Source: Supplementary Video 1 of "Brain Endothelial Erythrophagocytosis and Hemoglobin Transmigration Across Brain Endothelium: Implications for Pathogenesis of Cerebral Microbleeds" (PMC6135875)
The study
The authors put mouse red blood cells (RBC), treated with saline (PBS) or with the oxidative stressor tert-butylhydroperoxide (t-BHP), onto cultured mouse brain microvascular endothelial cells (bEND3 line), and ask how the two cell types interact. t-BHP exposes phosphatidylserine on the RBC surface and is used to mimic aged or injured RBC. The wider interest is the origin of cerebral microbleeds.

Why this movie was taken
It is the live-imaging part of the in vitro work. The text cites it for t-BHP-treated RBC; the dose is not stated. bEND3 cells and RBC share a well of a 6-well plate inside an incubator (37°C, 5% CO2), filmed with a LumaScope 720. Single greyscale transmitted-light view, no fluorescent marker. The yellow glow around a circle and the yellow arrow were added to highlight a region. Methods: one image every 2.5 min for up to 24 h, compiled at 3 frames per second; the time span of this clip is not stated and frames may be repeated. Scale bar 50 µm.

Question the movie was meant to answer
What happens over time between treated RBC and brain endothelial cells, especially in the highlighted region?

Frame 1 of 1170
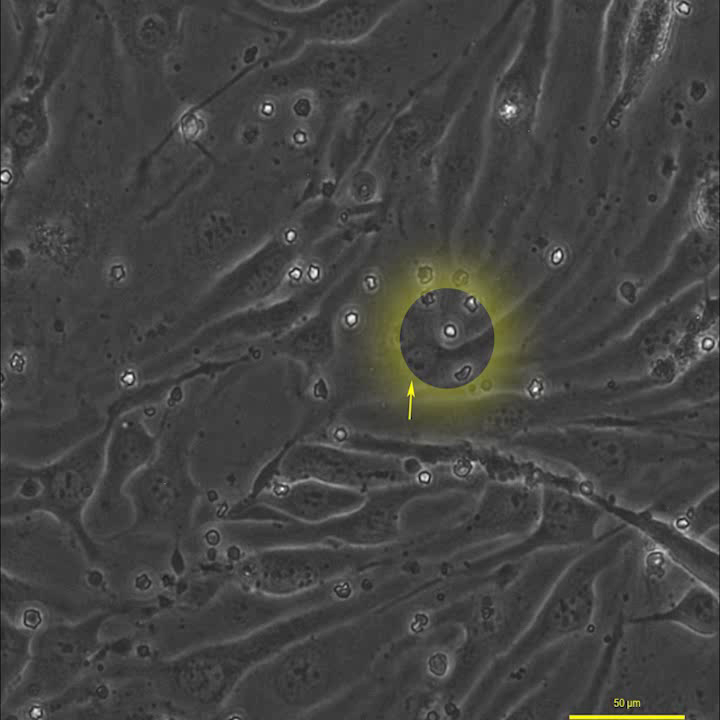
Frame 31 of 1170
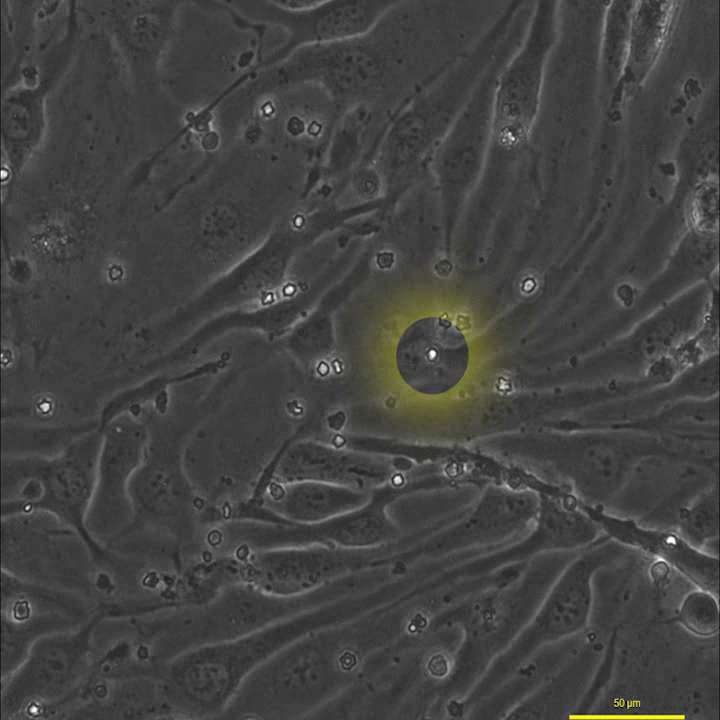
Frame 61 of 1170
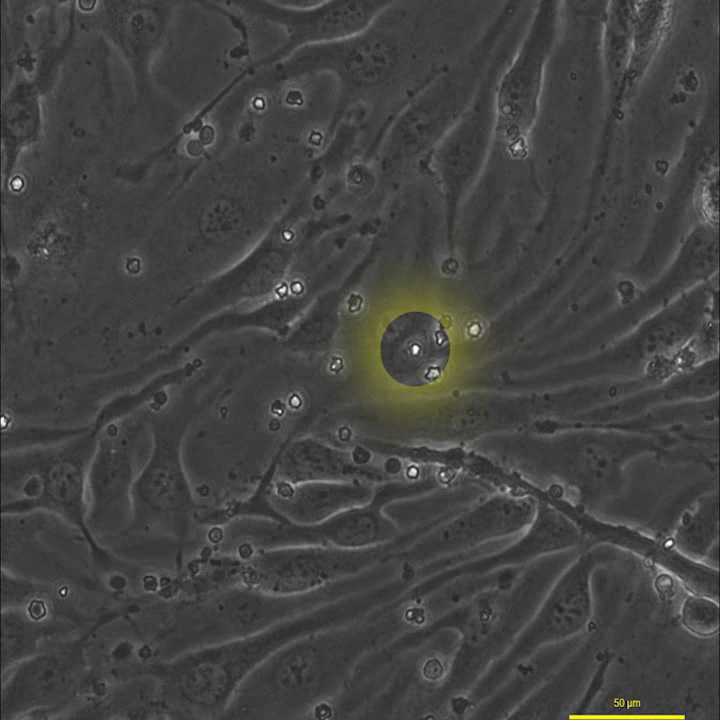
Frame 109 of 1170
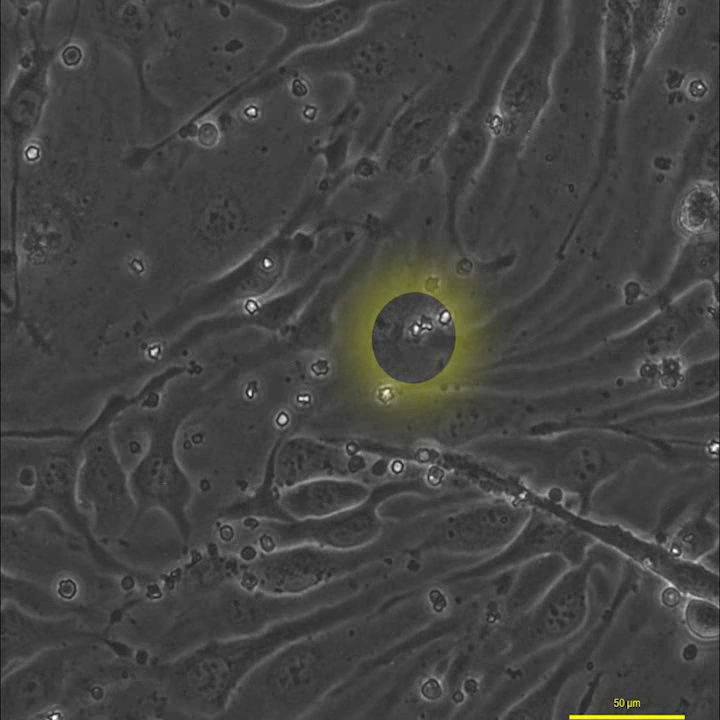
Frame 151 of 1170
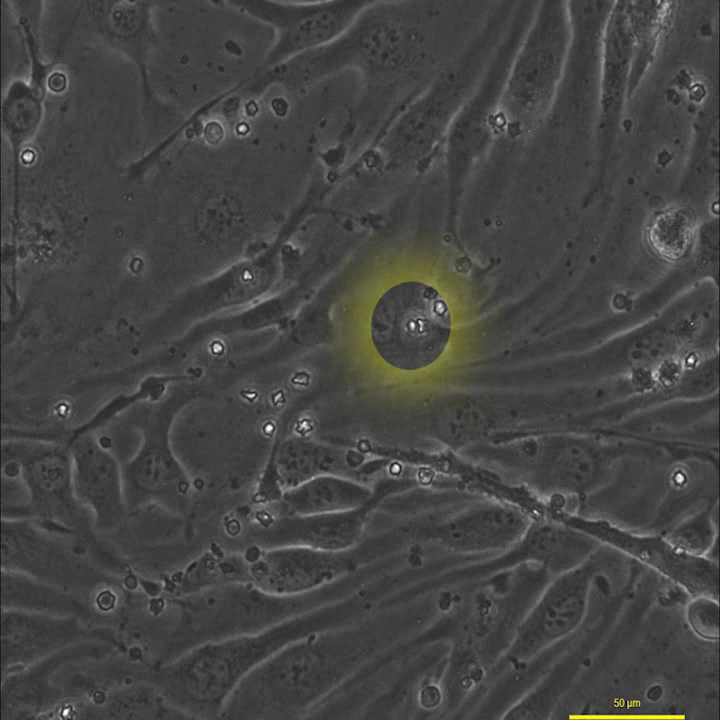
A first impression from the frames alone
A second red-cell-like body stays near another nucleus for hours, turns from dark to refractile, then appears to fragment. Seen: a round or star-shaped body is present in almost the same place in every close-up from frame 1. It looks like a dark-centred disc early and a dark crenated star around 134-267. It becomes a jagged refractile body over or beside a speckled nucleus around 301-401, then a scatter of small bright pieces around 454-501. Its position changes by only several µm between sampled frames. This lies outside the highlight, and its contrast change is the reverse of the highlighted pair's. Inference: a second bound red cell may be breaking up on or in an endothelial cell, with piecemeal fragmentation as a route distinct from smooth fading or sudden lysis. It could also be endothelial debris or vesicles, and identity between sampled frames is inferred from position.

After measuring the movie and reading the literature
Supposedly fragmenting red cell stays whole, then vanishes
In the one movie available, one small granular body that seemed to break up over a blood-vessel cell's nucleus stays a single object for about five hours and then disappears between two pictures, for a reason the movie does not settle.

The first reader suspected that a second red cell, outside the highlighted region, breaks up piecemeal over an endothelial nucleus. What could not be settled comes first: there is one movie, one body, no label and no control, so what the body is, whether it lay inside the cell, and why it finally vanished are untested. A test for a general wash-off did not support one.

The body is real. It is seen in all 125 clean pictures of frames 1-593 (about 5 h), with a median step of 1.3 µm, though it shifts about 37 µm in all. It starts inside a pale disc 10-13 µm wide, larger than a normal mouse red cell; the disc fades by about frame 137 and the body stays.

The refractile look is real but modest. The body has a bright centre long before; it is darker beside a cell edge at 265-285 and brighter over the nucleus from 289. One neighbouring cell also gains a bright bar without breaking. Orientation or height would explain this (inference).

Fragmentation is the part that fails. In 439-501 the spread of the body is 8.49 px, slightly above 8.04 px before (p=0.055) and above the later frames (p=0.047, uncorrected). That small rise counts against me. But cutting the same body in four by computer gives 9.5-11.1 px, spot counts within 14 px do not differ (p 0.24 and 0.58), and the body is compact again at 505-545 with 7.48 px. The still frames showed glints of a tumbling irregular body (inference).

Between 593 and 597 the body vanishes: contrast falls from about 12 to 2.7. By eye, four other bodies vanish in the same interval while the highlighted pair stays, and persistence of strong blobs is lower than in all 82 earlier intervals counted (0.47 against at least 0.58). Yet bodies already settled were lost at 4 of 70 with one threshold and 0 of 29 with another, within the earlier range. That test missed the target itself, so it is weak, but a general wash is not shown. Detachment in a local disturbance is the more likely reading (about 55%); sudden lysis remains open (about 25%).

The source paper cites the video only for adhesion and engulfment; its text as read and all six figures do not show this body. The nearest opened study reads oxidised red cells lying round nuclei after washing as intracellular. The present body adds no fragmentation route; the finding is ordinary and scores low.

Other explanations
1. Piecemeal fragmentation (first reader): about 7%. For: 439-501 spread slightly raised (p about 0.05), several bright spots. Against: 8.49 px is below all three synthetic splits, and a single compact body follows at 505-593.
2. Sudden lysis or complete digestion at 593-597: about 25%. For: no remnant; settled bodies in general were not washed off (0 of 29 and 4 of 70). Against: four nearby or loose bodies vanish in the same interval.
3. Different objects visiting one spot: about 5%. Small steps and steady look from 49 to 593 speak against; frames 1-45 are weaker.
4. Focus or display change behind the dark-to-bright switch: unlikely as a global cause, since neighbours at the upper left do not all change at 285-295; 1 neighbour also gains a bright bar at about 265-329 without breaking.
5. Early disc as a vacuole or phagosome shrinking round the body: about 20% for frames 1-100 only. Inside is no brighter than outside, where a watery vacuole usually looks bright in phase contrast (established knowledge).

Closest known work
Nearest opened: PMC13163024 (passages): live imaging every 2 min of oxidised RBC on SK-HEP1 cells; uptake within minutes, and RBC lying round nuclei after washing read as intracellular. Same: oxidised RBC next to endothelial-type nuclei. Differs: no single-body loss followed; different cell line. PMC6135875 (opened): the source, nothing on this body. PMC8365766 (opened in passages): PS dependence in bEnd.3, no live single-cell fate in the passages returned. PMC3577872 and PMC4364016 (abstracts only): PS-exposing red cells shrink, bleb and adhere to endothelium. Nothing is left as new: the claimed fragmentation is not there.

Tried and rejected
A field-wide wash-off, as stated in my first draft, was tested on settled bodies and not supported. That test matches blobs within 9-12 px and allows three pictures for return, so it can miss a loss when another body arrives; it also did not list the target's position among its 4 losses, so it missed the known case and its negative has limited weight. Persistence of all strong blobs is lowest at 597 among frames 200-597, but later intervals (703-737) are similar, and weak blobs show only a smaller dip (0.64 at 597, 0.56 at 601). An automatic tracker without waypoints lost the body after about 333 and was discarded. Interlaced blends were removed. The 9-px spot count failed its positive control. Connected area merged with cell edges and was not used. A check gave no output and was rerun as 21. A check was a look past the reported window.

